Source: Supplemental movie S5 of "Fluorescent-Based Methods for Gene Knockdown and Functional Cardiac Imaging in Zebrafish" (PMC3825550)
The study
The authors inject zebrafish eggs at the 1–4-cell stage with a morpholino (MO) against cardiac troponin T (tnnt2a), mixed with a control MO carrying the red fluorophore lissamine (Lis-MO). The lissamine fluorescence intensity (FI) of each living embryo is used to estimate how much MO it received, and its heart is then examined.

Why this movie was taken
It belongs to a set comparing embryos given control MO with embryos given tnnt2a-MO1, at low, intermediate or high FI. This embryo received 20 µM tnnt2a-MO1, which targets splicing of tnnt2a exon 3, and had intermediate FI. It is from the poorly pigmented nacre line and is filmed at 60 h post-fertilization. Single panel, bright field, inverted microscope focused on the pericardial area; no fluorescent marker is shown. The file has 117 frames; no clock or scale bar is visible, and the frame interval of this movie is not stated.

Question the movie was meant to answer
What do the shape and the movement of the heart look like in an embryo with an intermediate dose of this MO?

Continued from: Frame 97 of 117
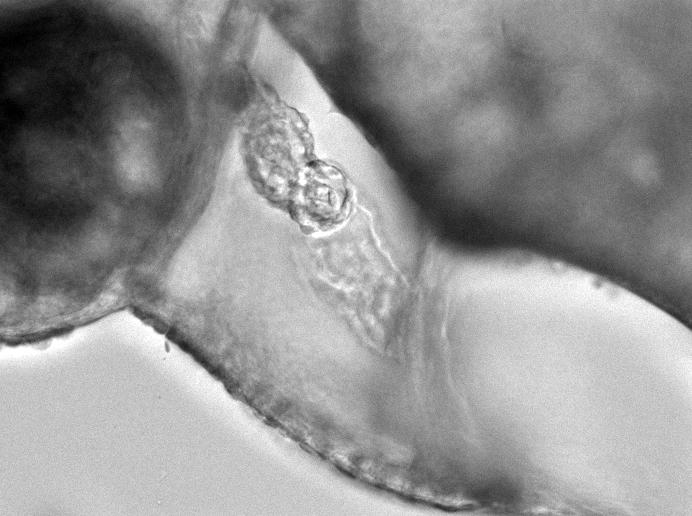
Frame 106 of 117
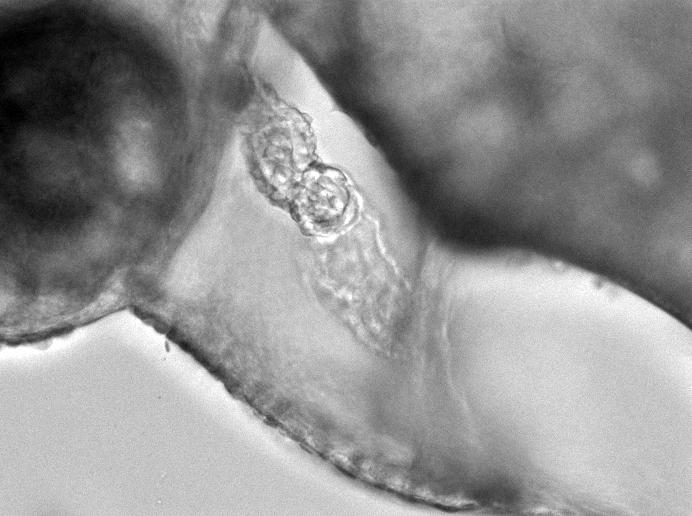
The heart completes its late relaxation step, rests, and then probably begins a sixth beat on schedule. Mostly between frames 97 and 101 the junctional ring widens toward the atrium, its angular folds pack into a compact core, and a second contour separates on its atrial side. The ventricle changes with it: its fine-grained interior resolves into larger clear patches split by a lengthwise line, perhaps a fold of wall or endocardium, with little change in size. This joint change favours late release of ventricular tension over a slipping atrial fold alone, although tilting through focus could also alter the texture.

From about frame 103 to 105 the walls are nearly still. At frame 106 the atrium's folds rearrange and its side away from the yolk moves outward, while the ring and ventricle barely respond. This comes about 20 frames after the fifth onset, as expected from a steady pacemaker, but one frame needs confirmation. No blood cells visibly enter, so the widening still shows no filling.

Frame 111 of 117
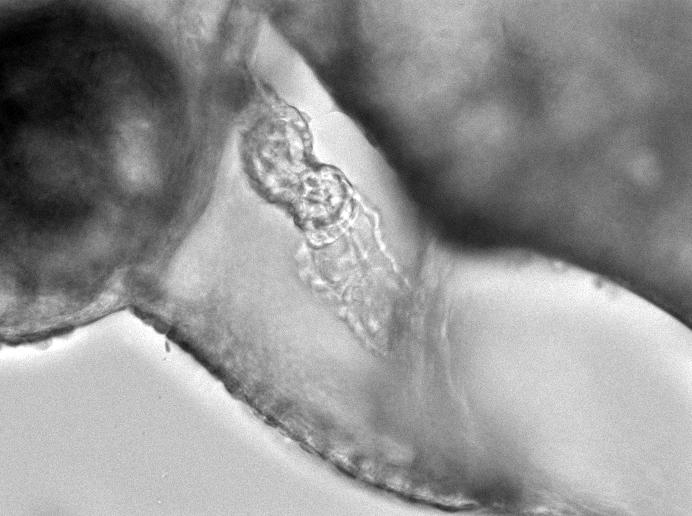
The heart's sixth beat is confirmed: the atrium contracts first and the junction follows, about 20 frames after the fifth beat, so regular pacing and atrioventricular coupling hold despite the knockdown. In frames 107 and 108 the atrium's yolk-facing wall shortens and bends inward while its opposite side bulges beside the junction, and the ring is pulled along, away from the yolk. The ring's own tightening comes later, from about frame 110. By frame 111 its inner outline has shrunk toward the ventricle into angular folds, leaving crescents of wall on its atrial side as the yolk-facing atrial wall lengthens again.

The ventricle responds with the ring. Its lengthwise line and clear patches blur into a finer texture, and its eye-facing edge becomes smooth and dark, while its width changes by no more than a few percent. This reverses the change seen during late relaxation, which strengthens the case for a small ventricular tension cycle, probably sustained by residual troponin T, though tilting through focus could contribute. No blood cells visibly cross, so ejection remains unshown.

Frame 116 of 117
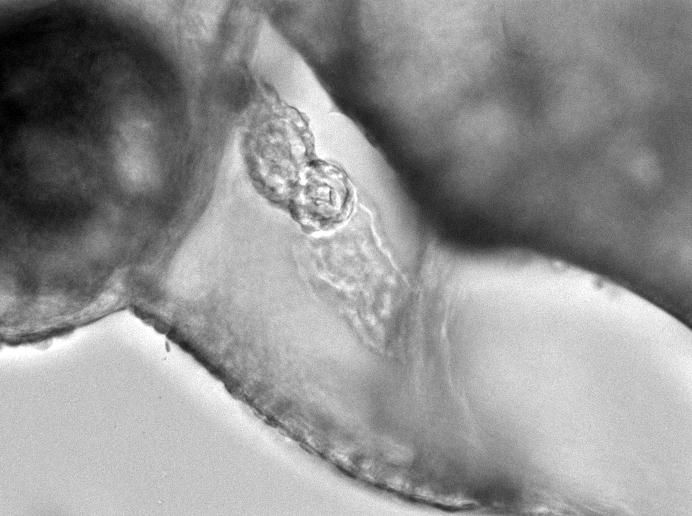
The heart relaxes from its sixth beat, about 20 frames after the fifth relaxation, so its steady rhythm persists. The junctional ring stays tight through frame 112, then rounds out mostly over the next two frames. Its inner outline opens into angular folds, while the crescents of wall on its atrial side merge into one bright rim. The opposite atrial bulge fades with this expansion, and the ventricle's eye-facing edge softens. The ventricle keeps moving, slightly faster by frame 116, while the atrium is almost at rest. This fits quick release of tension at the junction, with the ventricle letting go later.

Because the ring and ventricle tighten together, and both have thicker walls than the atrium, the ring is perhaps adjoining ventricle rather than the canal alone; the ventricle's slower release means the two are not identical in timing. This intermediate-dose heart remains stretched and poorly looped, with regular, sequential but weak motion. Residual troponin T probably sustains it, yet no blood cells visibly cross and pumping remains unshown.

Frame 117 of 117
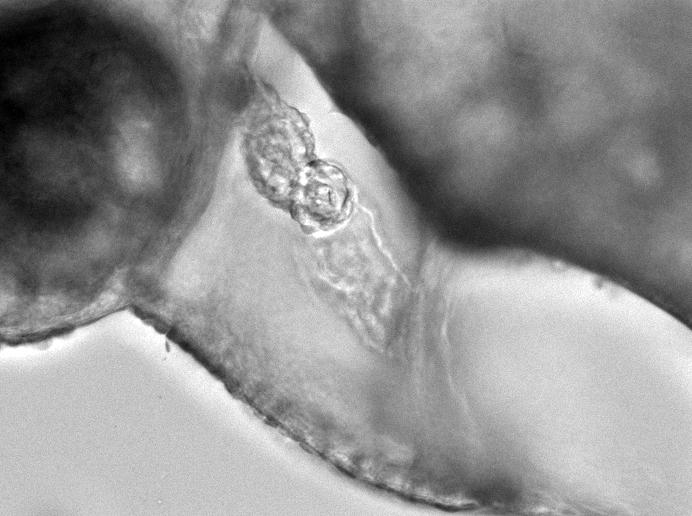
The ventricle is still relaxing after the sixth beat as the movie ends. In this frame its motion rises further, a rounded clear patch sharpens in it, and the junctional ring's angular inner folds shift and pack a little more tightly. The atrium's yolk-facing wall stays extended, so no seventh beat has started. The same step came at this point about 20 frames earlier, which makes late release of ventricular tension likely, although slight tilting through focus could add to so small a change.

Over six beats, this intermediate-dose heart keeps a regular rhythm and an atrium-to-junction sequence, while its chambers stay stretched in line and the ventricle barely changes size. Regularity and coupling therefore seem better preserved than force, as expected if troponin T is reduced but not absent. The rate itself may not be spared: in other work, larvae whose hearts were stopped by tnnt2a morpholino also paced more slowly (PMC11118826). No blood cells visibly cross, so effective pumping is never shown.

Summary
In a working heart, the pacemaker at the venous pole excites the atrium, then the atrioventricular canal and ventricle, and troponin T lets calcium turn each excitation into force. In this 60 h embryo that sequence runs, but weakly. The chambers lie nearly end to end in a swollen pericardial cavity. Six beats begin near frames 6, 25, 45, 66, 86 and 106, about 20 frames apart; without a frame interval, no heart rate can be given.

In each beat the atrium's yolk-facing wall shortens, its opposite side bulges and the junctional ring is tugged along. About four frames later the ring, possibly adjoining ventricle, tightens toward the ventricle (for example frames 29–31, 70–72 and 90–92), while the ventricle's edge smooths and its width changes by less than about 3%. The ring then rounds out (frames 74–75, 93–95 and 113–114). The ventricle lets go last, after which the ring widens toward the atrium. The heart is truly still for only about three or four frames before the next beat. Reduced but not absent troponin T probably explains the weak force. No blood cells visibly cross the junction.

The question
The movie answers this well for gross shape and the presence of a beat, and partly for function. The heart is stretched, poorly looped and surrounded by apparent oedema, with a small knobbly ventricle and a thin atrium in line (frames 1, 62 and 117). It moves regularly, atrium before junction, with every atrial beat followed by the junction. Nothing outside the heart moves like blood, whereas flow is obvious in head vessels and over the yolk in a control (S1) and the low-FI embryo (S4). Effective circulation is therefore unlikely, though only one focal plane is seen. The paper's other movies give context: the beat repeats about every 12–13 frames in two controls (S1, S2), about 15–16 at low FI (S4) and 20 here, and no beat is detectable at high FI (S6). This ordering suggests dose-dependent slowing if all were filmed at the same rate, which is not stated. With one embryo per dose, it cannot establish dose dependence or show that the morpholino caused this phenotype.

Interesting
First, relaxation has two phases: the ring rounds out, then widens again several frames later (37–41, 57–60, 79–83 and 97–101). Ventricular motion peaks about two frames before the ring's in each, so slow ventricular relaxation is likelier than a slipping wall fold alone. I am confident of the order, less of the cause. Fast light-sheet imaging of myocardial calcium and membranes would test it.

Second, the ventricle's relaxed surface is knobbly and smooths with each beat. Its cardiomyocytes may round up or protrude when tension is low; loose epicardial or pericardial cells could look similar. I am moderately sure of the change, less of its source. A membrane reporter in cardiomyocytes, with sarcomere staining and tnnt2a rescue, would test it.

Third, a regular rhythm and one-to-one atrioventricular sequence persist without visible blood flow, yet the beat may be slow. In other work, stopping contraction with tnnt2a morpholino or a myosin inhibitor slowed pacing, and some morphants showed atrioventricular block (PMC11118826), so lost mechanical feedback could slow this pacemaker. Voltage mapping alongside labelled red cells, across FI levels and with known frame times, would test this.

